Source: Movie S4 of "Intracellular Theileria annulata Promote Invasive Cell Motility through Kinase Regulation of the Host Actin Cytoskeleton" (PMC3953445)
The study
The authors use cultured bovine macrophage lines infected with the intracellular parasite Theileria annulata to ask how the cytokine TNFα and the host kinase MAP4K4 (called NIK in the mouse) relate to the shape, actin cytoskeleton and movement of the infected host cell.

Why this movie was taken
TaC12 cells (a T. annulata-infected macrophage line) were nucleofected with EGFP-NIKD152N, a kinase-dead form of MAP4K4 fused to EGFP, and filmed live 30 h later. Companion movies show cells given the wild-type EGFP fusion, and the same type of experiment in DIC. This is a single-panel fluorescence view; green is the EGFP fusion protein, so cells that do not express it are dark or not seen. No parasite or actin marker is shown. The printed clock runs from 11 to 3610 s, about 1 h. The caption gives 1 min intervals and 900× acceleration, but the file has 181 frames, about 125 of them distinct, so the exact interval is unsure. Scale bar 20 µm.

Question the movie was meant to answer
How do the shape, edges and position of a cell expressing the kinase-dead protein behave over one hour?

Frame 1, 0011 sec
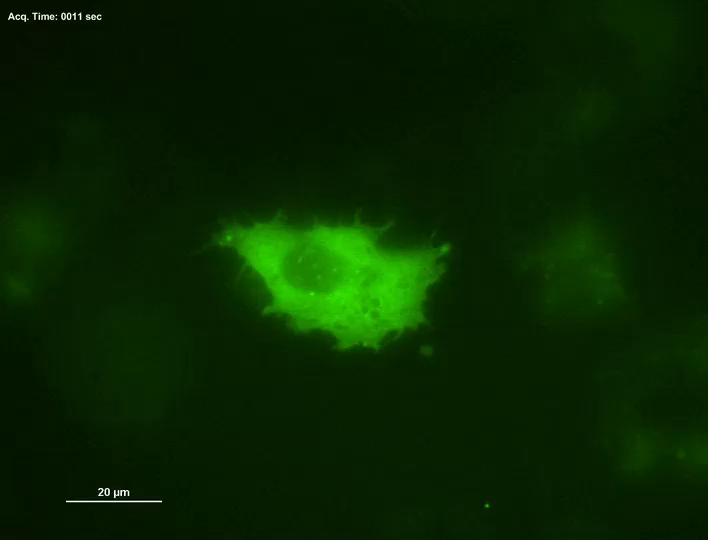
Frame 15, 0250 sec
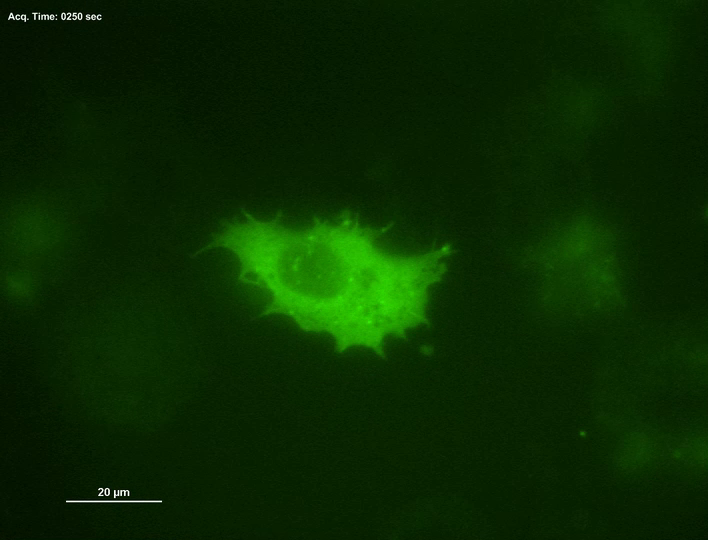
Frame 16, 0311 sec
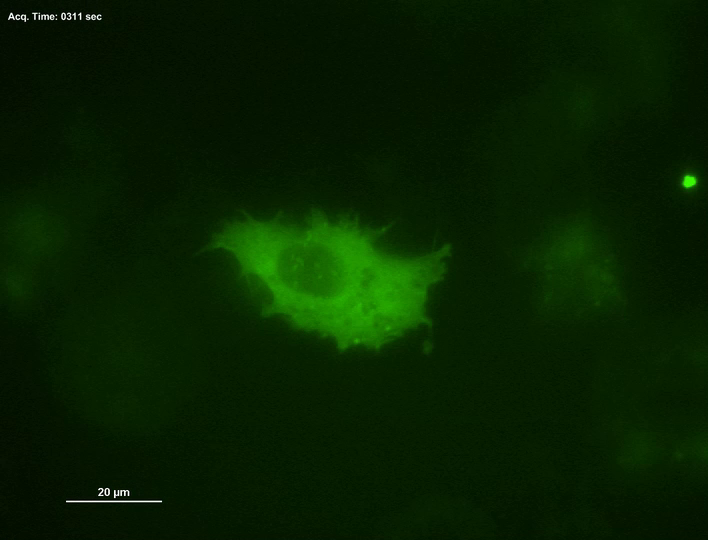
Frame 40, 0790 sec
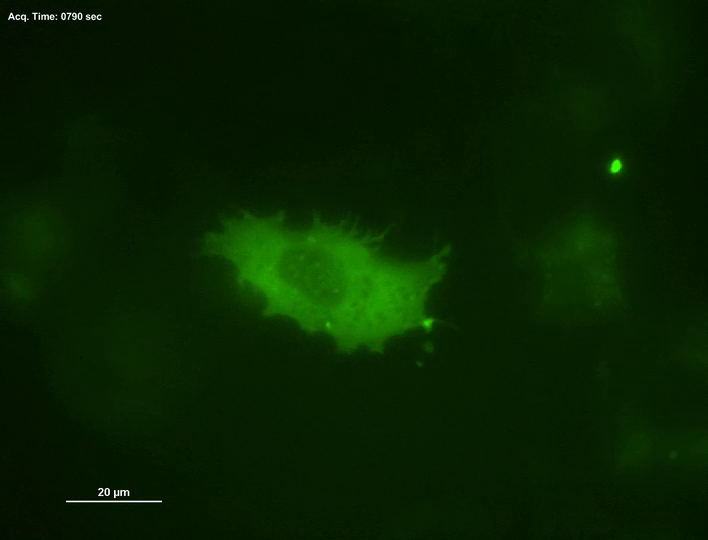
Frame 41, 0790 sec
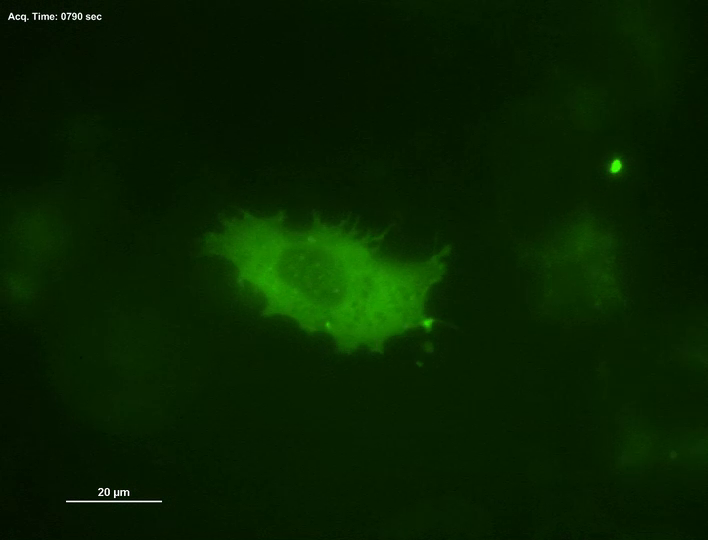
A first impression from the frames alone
Half-polarised cell: one flank advances and the opposite margin draws in, but the far corner never lets go. Seen: the upper margin near the far corner becomes a deep concave arc and that corner thins to a strand whose tip hardly moves, while the flank below the nucleus-side corner spreads outward. My earlier measurements put the centre shift at only about 3-4 µm. Established: MAP4K4 promotes focal adhesion disassembly in carcinoma cells, and its loss stabilises adhesions. Inference: the cell may have a weak front-rear bias but fail at rear release, rather than lacking protrusion or polarity altogether. A cadherin-like or mechanical hold by the adjoining cell could look the same, and this is one cell.

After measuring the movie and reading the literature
Apparent cell tail borders a touching neighbour
In the one filmed macrophage carrying an inactive version of a movement kinase, one side shifts about 5 micrometres in an hour while a corner stays put, but the retreating edge is the border with a touching neighbour and other corners of the same cell, and of that untreated neighbour, also stay put, so the movie does not show a failure to release a tail.

What cannot be tested comes first: there is one kinase-dead cell, one wild-type cell, no EGFP-only cell, no isolated D152N cell and no adhesion or junction marker. Failed rear release is therefore untested, and part of the evidence runs against it.

The shape change is real in 1 of 1 cell. After correcting for rescaled brightness, four thresholds agree: the centre moves 3.4-3.6 µm, with one main gain at the lower-left flank and one main loss at the upper right margin. The arc retreats 4.6 µm and the flank advances about 5 µm. The faint corner tip ends about 1 µm from its start, but its brighter part recedes 3.8 µm.

The companion DIC movie S3 shows the same field. The arc is the border with a neighbour lacking visible EGFP, and the strand is a thin rim where the two outer edges meet. Cell-like texture lies just beyond the fluorescent edge at 56 of 60 time points by the median, though only 33 of 60 when every sampled column must pass. So the margin is a shared border rather than a free rear; complete absence of gaps is not proven, and who drives the border is inferred.

Two measurements argue that the corner is not special. Free corners of the same cell end only 1.6-2.5 µm from their starts, and a spike of the non-expressing neighbour keeps its place in 7 of 7 frames across the hour. The first weakens my own earlier idea of a hold by the neighbour; the second weakens a kinase-dead effect. Two of two non-expressing cells tracked in this field moved 3.3-4.0 µm, like the D152N nucleus, by rough tracking.

In favour of the kinase, the wild-type cell's contact strand holds about 16 min and then recedes about 19 µm in about 10 min, and the cell travels 38 µm. The method can therefore see release, but this is one cell.

The source paper reports only that wild-type, not kinase-dead, MAP4K4 promotes motility, with unchanged directionality after knockdown. The nearest paper opened, on A431 clusters, already shows that MAP4K4 loss stabilises focal adhesions and cell-cell junctions, but with fewer retraction fibres. What remains new is a single-cell edge measurement. The weak-bias half of the interpretation is supported; the failed-release half is not shown.

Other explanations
1. Kinase-dead MAP4K4 blocks rear release (about 8-10% as the main cause here). Tests needed and missing: EGFP-only and isolated D152N cells, paxillin, strand cutting. For: the wild-type left contact strand stays near x 295-315 for about 16 min, then recedes about 19 µm over about 10 min (threshold 0.25; this replaces my earlier 19 and 5 min), and that cell moves 38 µm; free corners of the D152N cell also stay put; MAP4K4 inhibition stabilises adhesions in A431 cells. Against: n = 1 per construct; a spike of the non-expressing neighbour has its tip at the same place in 7 of 7 frames spanning the hour, although it is tethered by a fibre to another cell; the bright part of the D152N corner does recede 3.8 µm; a wild-type corner also holds near x 464-473 for over 10 min; A431 cells without MAP4K4 activity had fewer and shorter retraction fibres.
2. Low motility of crowded cells, unrelated to the construct (about 25%). For: 2 of 2 non-expressing cells tracked in S3 moved 3.3-4.0 µm against 3.4 µm for the D152N nucleus, rough texture tracks checked by eye. Against: in S1 untransfected tracks read 5.5-11 µm, but the 11 µm track failed after frame 74 and one was not checked. No EGFP-only test.
3. Held by the neighbour (about 5% as the main cause): see the free-corner result above.
4. Display, focus or bleaching artefact (about 2%): four thresholds and the DIC outline agree.

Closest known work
Nearest: PMC10300198 (passages opened), A431 carcinoma clusters. Same: MAP4K4 loss impairs cluster migration and protrusion/retraction, and stabilises focal adhesions and cell-cell junctions; kinase-dead D153N does not rescue; high kinase-dead expressors stay in clusters while wild-type expressors detach. Differs: epithelial clusters, adhesion and force measurements, large protrusions and fewer retraction fibres after loss. Left as new: only a one-hour edge measurement of one D152N-expressing, Theileria-infected macrophage, with no mechanism. PMC3953445 (source, opened): not motile, no edge analysis. PMC5354600 (opened by keyword): commentary, no release result in the passages. Abstracts only: PMC6718686, fly Misshapen in border cells; PMC3782453, Theileria macrophage filopodia and blebs.

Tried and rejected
Misplaced normalisation regions, redone in checks. Fluorescence nucleus segmentation failed; a DIC track was used. Phase-correlation drift was unstable. First neighbour-tip track missed the spike; re-checked at the right place in a check. First wild-type strand times were too loose; remeasured in a check. The wild-type lower-right tail retracts about 9 µm in x within 6 min at threshold 0.25 but only about 2 µm at 0.4, where most of the tail is too faint, so it is not used as main evidence. 'No visible gap' was narrowed after the texture test. Contact as the reason for corner persistence was weakened by the free-corner test.

